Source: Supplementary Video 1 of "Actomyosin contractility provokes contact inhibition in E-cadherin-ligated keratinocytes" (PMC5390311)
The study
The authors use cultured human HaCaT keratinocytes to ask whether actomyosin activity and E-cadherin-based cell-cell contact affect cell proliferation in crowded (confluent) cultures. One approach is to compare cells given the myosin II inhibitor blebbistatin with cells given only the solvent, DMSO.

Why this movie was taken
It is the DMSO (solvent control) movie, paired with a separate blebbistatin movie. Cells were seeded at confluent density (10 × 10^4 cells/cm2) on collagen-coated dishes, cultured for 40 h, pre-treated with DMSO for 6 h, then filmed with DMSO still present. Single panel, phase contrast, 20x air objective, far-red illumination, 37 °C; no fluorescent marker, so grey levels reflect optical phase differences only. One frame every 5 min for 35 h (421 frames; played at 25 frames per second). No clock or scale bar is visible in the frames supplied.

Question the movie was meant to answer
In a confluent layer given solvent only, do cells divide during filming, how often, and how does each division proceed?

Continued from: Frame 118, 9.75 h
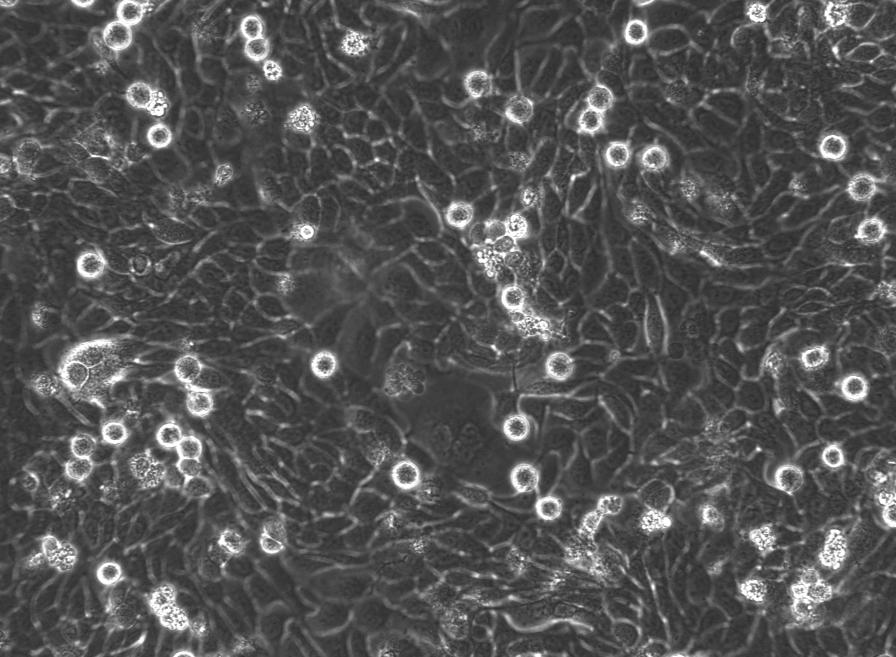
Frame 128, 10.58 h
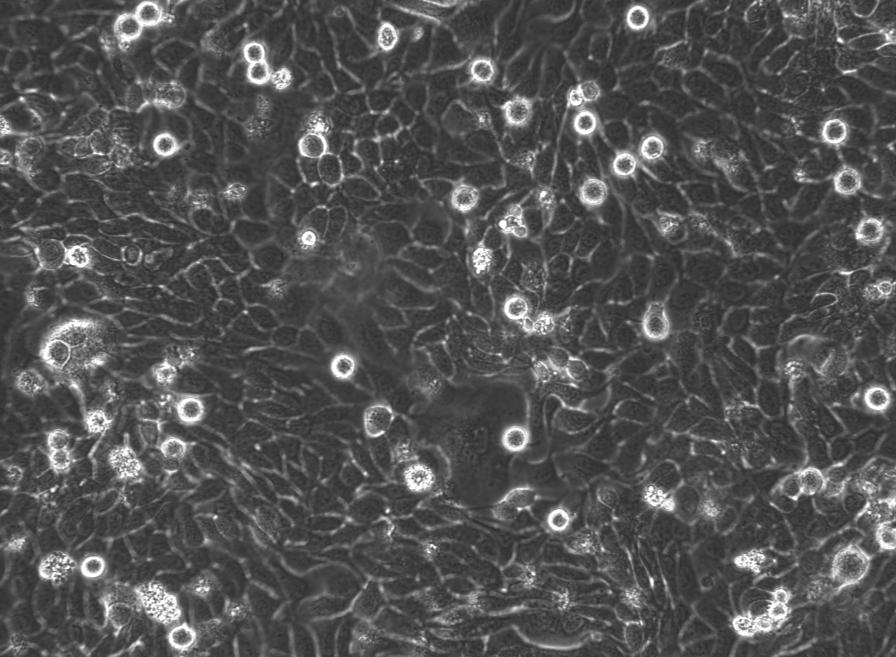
Crowded solvent-treated keratinocytes divide in a burst here. To the right of the broad flat cell, three spheres cleave between 9.83 and 9.92 h. One pair flattens by 10.58 h, while a neighbour lifts between the other two pairs from 10.17 h and becomes a sphere itself, so that crowded group mixes new daughters with a new mitotic candidate. The sphere just beyond the flat cell's upper right cleaves between 9.92 and 10.00 h, about 1.2 h after it rounded, and its daughters spread by 10.58 h. The lower-right neighbour cleaves near 10.17 h and flattens by 10.33 h, just under an hour after rounding. The older sphere against the flat cell's right side, round since about 6.6 h, remains single, so its long delay stands out.

Entry speed varies. A triangular cell above and right of the flat cell rounds between 10.17 and 10.33 h, whereas a spindle farther right shortens into a teardrop by 10.33 h and still keeps a tail at 10.58 h, perhaps held by residual adhesion.

A smooth sphere at the flat cell's lower left turns speckled at 10.58 h; this could be early death or pre-cleavage blebbing.

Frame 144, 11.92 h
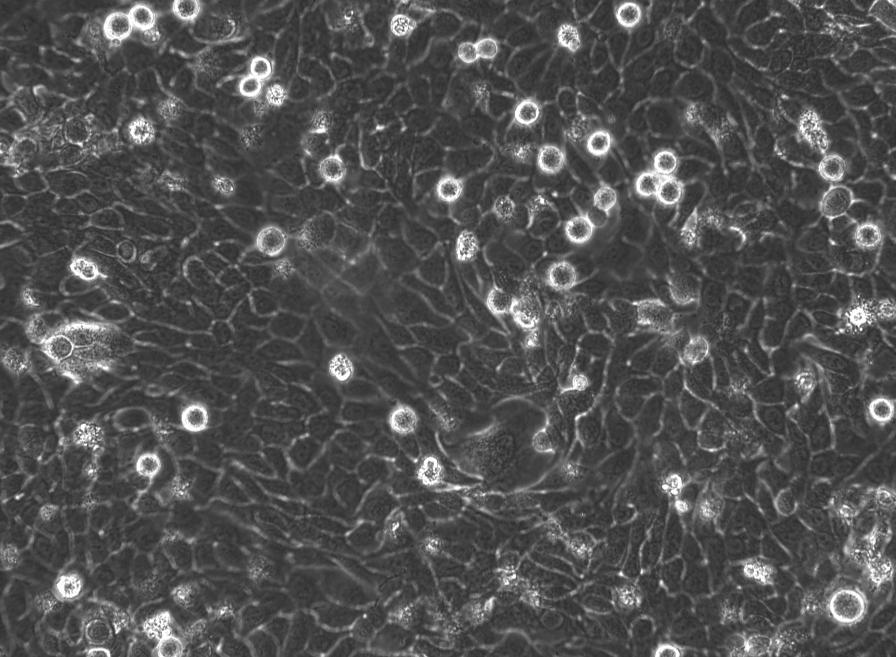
The most delayed keratinocyte finally divides. The sphere against the broad flat cell's right side, round since about 6.6 h, elongates at 11.08 h, is a rough dumbbell at 11.17 h and two smooth daughters by 11.33 h, which flatten together. Some 4.5 h of rounding therefore ended in normal cleavage, so it was slow in mitosis rather than poorly attached.

Others take about half an hour to an hour. Near the bottom, left of the flat cell, one rounds by 10.83 h, is a dumbbell by 11.25 h and has nearly merged with the sheet by 11.50 h. The tailed cell to the right rounds by 10.83 h and becomes a rough pair by 11.25 h, then flattens. Two neighbours of it cleave by about 11.67 h, one in the upper-right group by 11.58 h, and the cell that rose between new daughters on the right by 11.00 h. A sphere near the top forms two daughters by 11.92 h.

Entry continues: a lens-shaped cell left of centre becomes a sphere between 11.50 and 11.92 h. The upper-right trio is not one division's product, because two existing spheres meet and a third cell rounds beside them.

The speckled cell at the flat cell's lower left stays compact and granular without respreading, favouring death over pre-cleavage blebbing. Spheres farther up and left and at the flat cell's lower right also turn granular.

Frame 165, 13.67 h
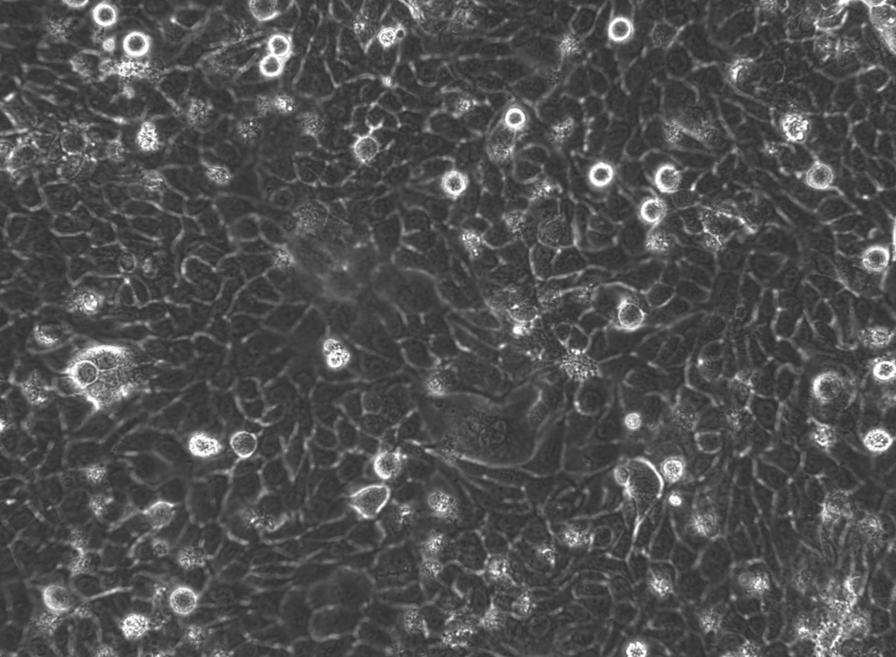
Several keratinocytes complete mitosis in this interval, showing that dense packing does not prevent cleavage or reintegration. Two spheres, one at the broad flat cell's upper left and one farther up and left, become pairs by 12.50 h and are back in the sheet by 12.83 h. Another two above and right of the flat cell divide by 12.17 and 12.50 h. Farther right, a rounding cell becomes a sphere by 12.50 h, is rough by 13.00–13.08 h and leaves two low bodies by 13.33 h, so blebbing probably again accompanies cleavage. The last-rounded member of the upper-right trio contracts at 12.42 h, shows a speckled outline at 12.50 h and lies as low smooth material by 12.75 h, so it probably also divided and respread rather than died. The upper daughters left round at 11.92 h have respread too.

Entry continues: a cell beside the granular sphere left of the flat cell rounds between 13.08 and 13.33 h. A trapezoid on the right rounds more slowly, by 12.83 h, and stays undivided.

The very large lower-right sphere roughens by 12.50 h and becomes speckled remains, while the granular cell at the flat cell's lower left fades, confirming death.

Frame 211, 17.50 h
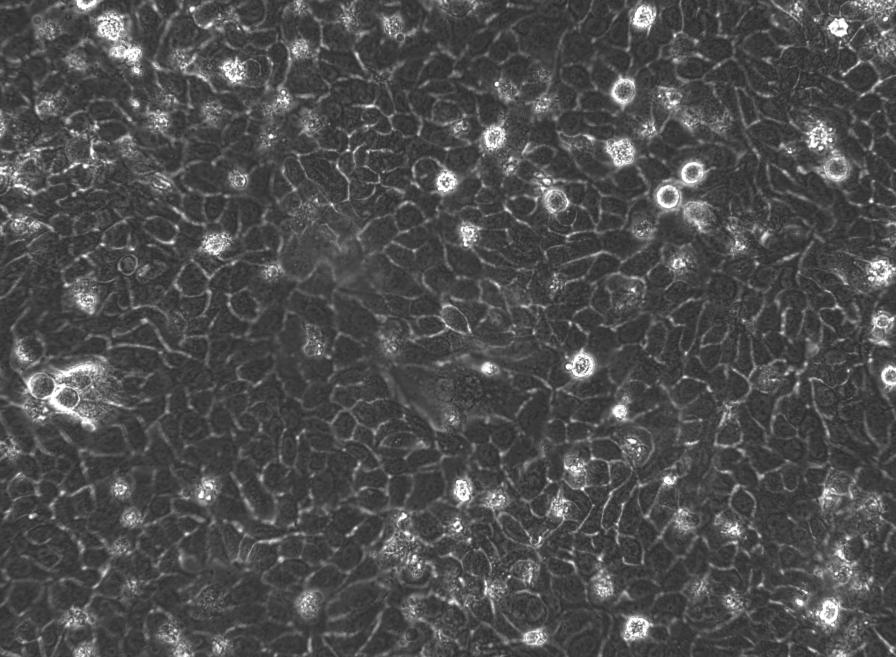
Keratinocytes still divide here, while fewer smooth spheres stand above the sheet, from about nine near 14 h to about five near 17 h, and the layer looks more evenly tiled by small polygonal cells. At the broad flat cell's lower left, one sphere is two daughters by 14.50 h, and its neighbour becomes a rough pair at 15.58 h and is low by 16.00 h. A third cell there lifts by 16.42 h, divides at 16.92–17.00 h and is flat by 17.33 h. The large comma-shaped neighbour at the flat cell's lower right is a sphere by 14.08 h, trailing thin processes that are probably residual adhesions. It stays round through 15.58 h and breaks into a lobed group of at least two bodies, perhaps three, at 15.67 h. Low cells occupy its place by 16.08 h. If three, such a large cell may have divided with a multipolar spindle.

Other spheres die: those at the upper left and one in the upper-right group turn granular by 14.92–15.58 h. Two smooth spheres in that group remain undivided throughout, so they are probably arrested or poorly attached.

The flat cell's granular centre shifts up and left as neighbours reclaim its lower right, suggesting slow migration under crowding.

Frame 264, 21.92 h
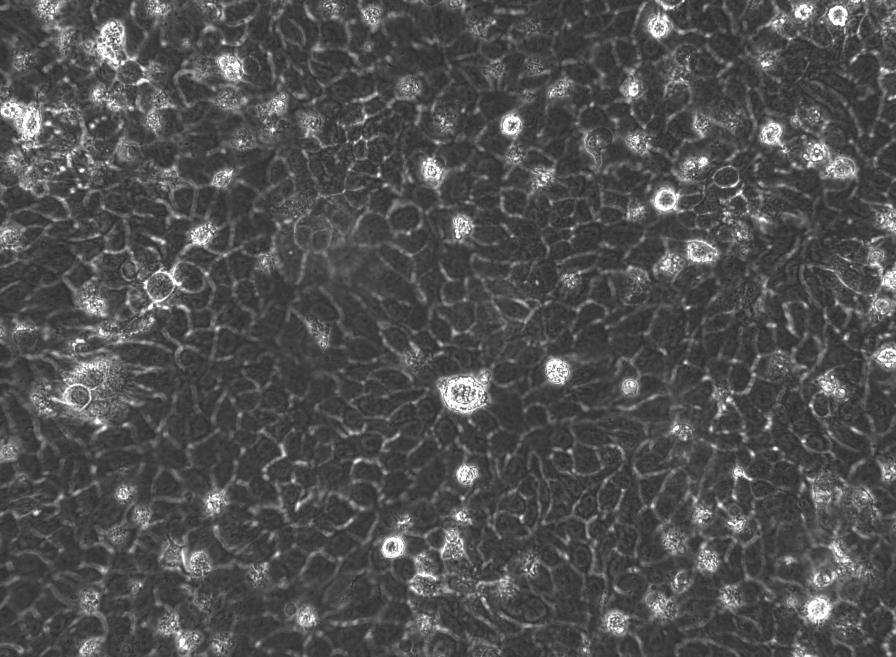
The broad flat keratinocyte is eliminated from the sheet, and abruptly. It still lies thin and flat at 19.25 h; by 19.33 h, one 5 min frame later, it has collapsed onto its granular centre as a huge raised body with a rough, blebbed edge. Such speed fits sudden adhesion loss with contractile recoil, probably driven by its own actomyosin, better than slow squeezing by neighbours. Borders of small neighbours cross the vacated area at once, so they probably already reached under or over its thin margin. The cell could be attempting mitosis, but it stays granular and uncleaved for more than two hours, so death or extrusion is likelier. Its earlier drift, which I called slow migration, may have been the start of this loss of territory.

Division continues inside the sheet. Pale round cells with thin bright outlines appear and usually leave within about an hour. Up and left of the collapsed cell, two touching pale discs at 21.17 h are separate cells rather than daughters. The larger is still single at 21.33 h, is two bodies separated by an oblique border at 21.42 h, and is nearly flat by 21.50 h.

One of the two persistent upper-right spheres turns granular by 18.25 h; its partner stays smooth and undivided, as does a new sphere near the bottom from 18.25 h.

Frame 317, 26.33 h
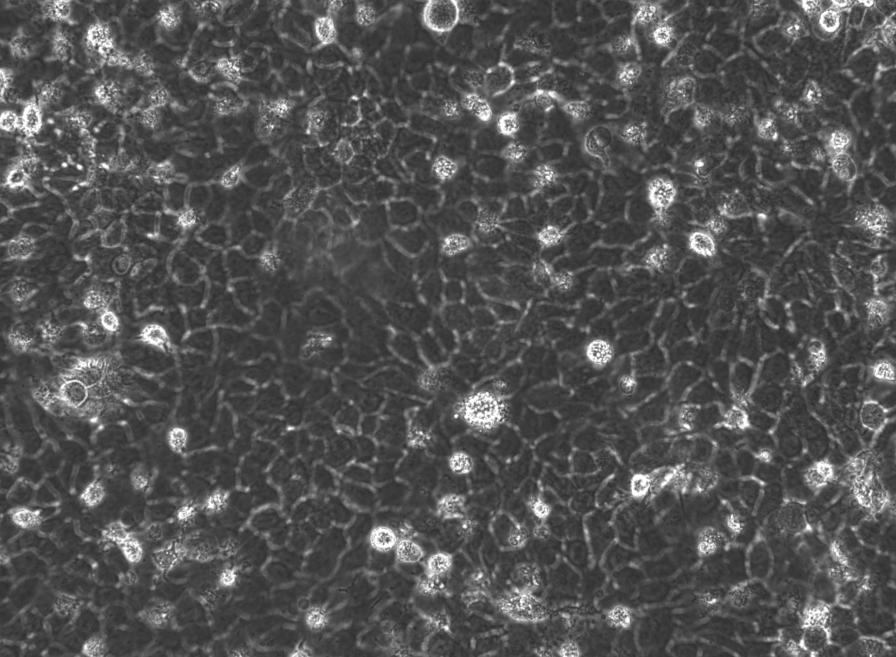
The keratinocyte sheet keeps losing raised cells while staying closed. The collapsed broad flat cell loses its clear rim between 22.67 and 24.17 h and becomes a speckled mound that never cleaves, which favours death over attempted mitosis. Small neighbours still pack tightly around it. The long-undivided upper-right sphere stays smooth to about 25.9 h, then is granular by 26.25 h, so prolonged rounding can end in death rather than division. The smooth sphere near the bottom still has not divided.

Some losses seem to start inside the layer: below and right of the mound, a faint speckled patch at 23.42 h becomes a bright spindle by 24.17 h and a compact body later. This suggests extrusion, probably helped by neighbours' actomyosin.

Pale round cells still come and go, and some divide. Well to the left of the mound, one is a single disc at 22.00 h and appears as two bodies with a bright border between them at 22.08 h. Another, beside the mound, is round to 23.58 h, distorted at 23.67 h and flat by 23.83 h, which fits quick mitosis without clearly showing two daughters. A large sphere newly standing at the top edge by 26.33 h is another candidate.

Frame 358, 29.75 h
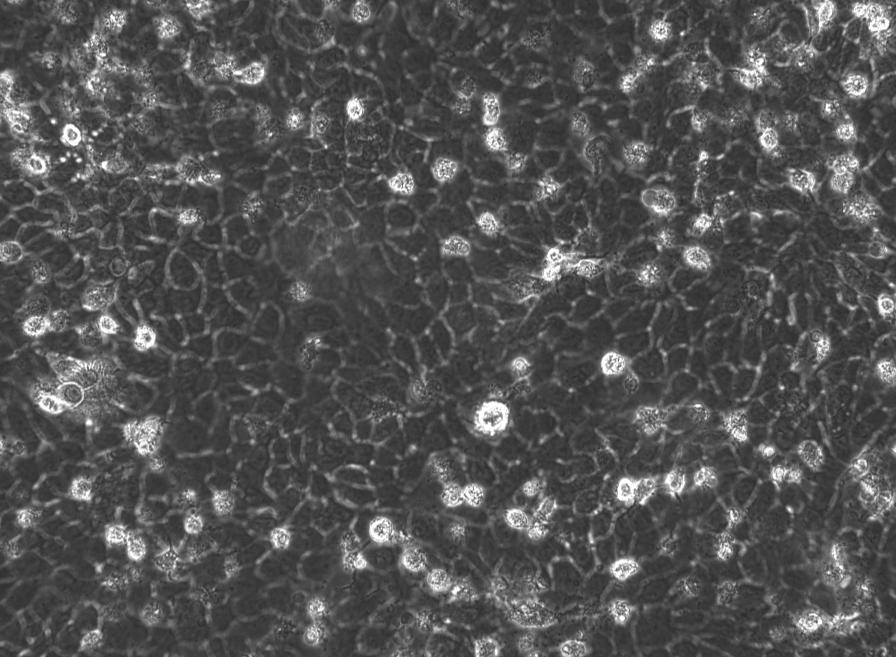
Loss of cells from the top of the closed sheet is now the clearest process. The remains of the broad flat cell keep their speckled edge until 29.17 h, then tighten into a smaller body with a bright rim by 29.75 h. This probably marks late condensation of a dying cell, since no daughters appear.

To its lower right, the bright spindle and speckled patch beside it resolve by 28.00 h into a row of discrete raised bodies. That suggests grouped extrusion or fragmentation of a larger dying cell. Above and right of the mound, faint speckled material similarly gathers into bright bodies, with elongated neighbours pointing toward it by 29.17 h. They may be pulling or crawling inward to close the layer through actomyosin and junctions.

The large top-edge sphere is irregular by 26.92 h and gone by 27.50 h, and a pale round cell nearby also disappears, consistent with brief mitoses, though cleavage is not resolved. A bright oval near the bottom, new at 28.58 h, remains undivided.

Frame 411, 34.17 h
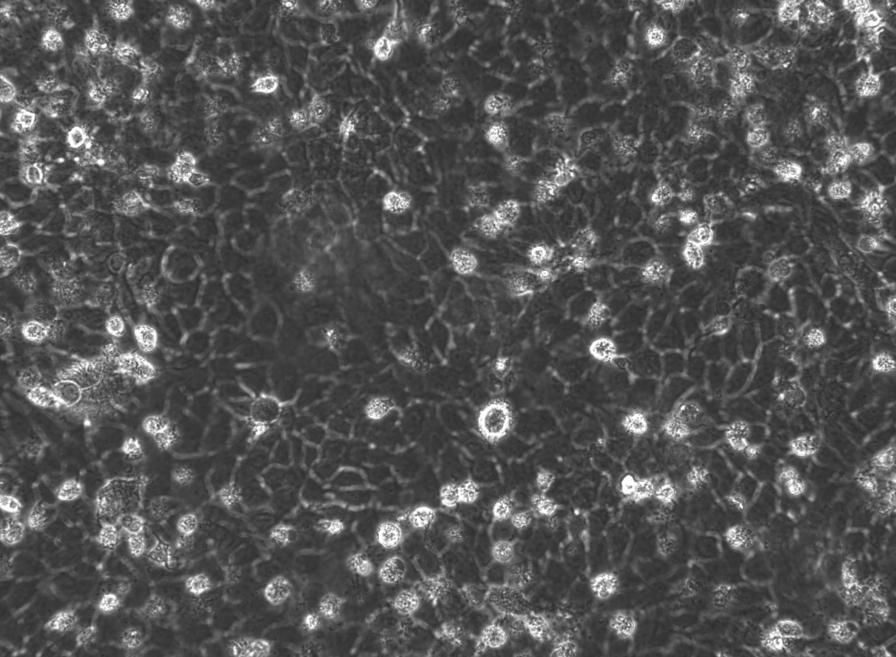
Cells continue to leave the closed keratinocyte sheet, and this interval shows diffuse patches condensing into discrete bodies. To the right of the broad flat cell's remains, low speckled patches become compact, bright bodies by 31.25 h, then persist without cleaving or respreading. This fits dying cells contracting as neighbours squeeze them upward, though phase contrast cannot establish whether death or extrusion came first. The junctional network beneath stays closed, so loss opens no lasting gap. The flat cell's remains become a smooth-rimmed oval without daughters, and the bright oval near the bottom turns granular by about 31.25–32.00 h, favouring death over delayed mitosis.

Mitotic entry probably continues: left of those remains, a pale, smooth round cell appears by 34.17 h with thin lines radiating to its neighbours, probably retraction fibres or strained junctions. Near the right edge, another is visible at 31.25–32.00 h and gone by 32.67 h. Neither cleavage is seen, so both remain candidates.

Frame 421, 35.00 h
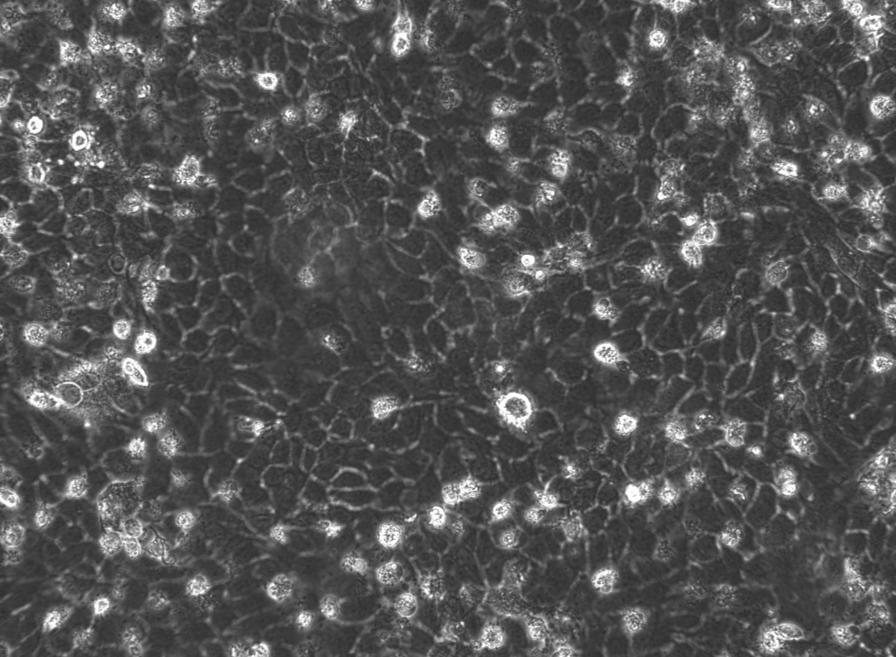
One mitotic candidate in the closed sheet reaches its outcome. The pale keratinocyte with radiating strands, left of the broad flat cell's remains, stays round through 34.58 h, loses its outline by 34.75 h and is replaced by low material beside a bright body by 34.83 h. This abrupt exit strengthens the case for mitosis followed by respreading, but two daughters are not clearly resolved.

The flat cell's remains swing and shift to the right between 34.42 and 34.58 h, showing a granular bulge but no cleavage, so they are probably dead and only loosely held. Above and to their right, one granular body shrinks to a small, smooth, bright sphere, probably by late apoptotic condensation.

The network of cell borders beneath remains continuous. Over 35 h, solvent-treated cells therefore divided under confluence, most clearly in the first half, while raised cells were also lost. This movie alone cannot assign either process to myosin II.

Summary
Confluent HaCaT keratinocytes keep renewing a closed sheet. To divide, a cell rounds above its neighbours, cleaves, and its daughters respread; in other cells, cortical myosin II and adhesion loss drive rounding, and an actomyosin ring drives cleavage. At 0 h, the sheet mixes small polygonal cells, aligned elongated cells and a giant flat cell. Through about 17 h, cells round at scattered places, often within 15–25 min. Many stay round for roughly 0.5–1.5 h, one for about 4.5 h, then cleave within 5–15 min, and their daughters rejoin the sheet. Other round cells turn granular and break up, so death accompanies division. Smooth raised spheres rise from about 20 at 0 h to about 47 at 6 h, then fall to about five by 17 h over a more even mosaic of small polygonal cells. The giant cell collapses within one 5 min frame, 19.25–19.33 h, and never cleaves. By 35 h, many compact or granular bodies lie over a sheet whose visible borders remain continuous.

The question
The movie answers partly. Solvent-treated cells clearly divide at confluence: cleavages at 1.08–1.17, 4.58–4.67, 7.50, 9.17–9.25, 11.08–11.17 and 16.92–17.00 h show a round cell elongating and becoming a pair, often after a rough dumbbell stage, and usually respreading. I followed more than 30, most before 14 h but several between 14 and 17 h. Later dividing cells are pale and quick to flatten; at 21.33–21.42 h and probably 22.00–22.08 h they become two bodies, while others, such as that at 34.58–34.83 h, remain candidates. Two rounded neighbours can also touch and imitate daughters, as at 1.00 and 6.58 h. Frequency stays unresolved, because I did not track every cell and dying cells also look round. The apparent decline therefore needs counting in every frame, and only the blebbistatin movie can address myosin II.

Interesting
First, the giant flat cell loses territory slowly, then collapses in 5 min or less and stays uncleaved. Sudden adhesion failure and recoil fit that speed better than gradual squeezing, but neighbours may have undermined it, or it may have died on its own. The speed is certain; the cause is not. DNA and caspase reporters with faster imaging, or killing such cells with a laser, would show whether death precedes detachment.

Second, long rounding has opposite outcomes. One sphere round from about 6.6 h divided at 11.17 h and its daughters flattened, whereas an upper-right sphere stayed smooth until about 25.9 h and then turned granular. The first was slow mitosis; the second could be mitotic arrest followed by death, or detachment. In drug-arrested cells, death and exit from mitosis compete (PMC3006339), but no such arrest is shown here. Labelled histone H2B with a caspase dye would separate these cases.

Third, aligned, uneven cells give way to compact polygons between 9 and 17.5 h as smooth spheres become fewer. Crowding may jam the sheet and slow cycle entry, while raised bodies may include stratifying cells. I am moderately sure of the coincidence only, since late mitoses are paler and easier to miss. FUCCI with cell tracking, plus involucrin and caspase-3 staining, would test this.

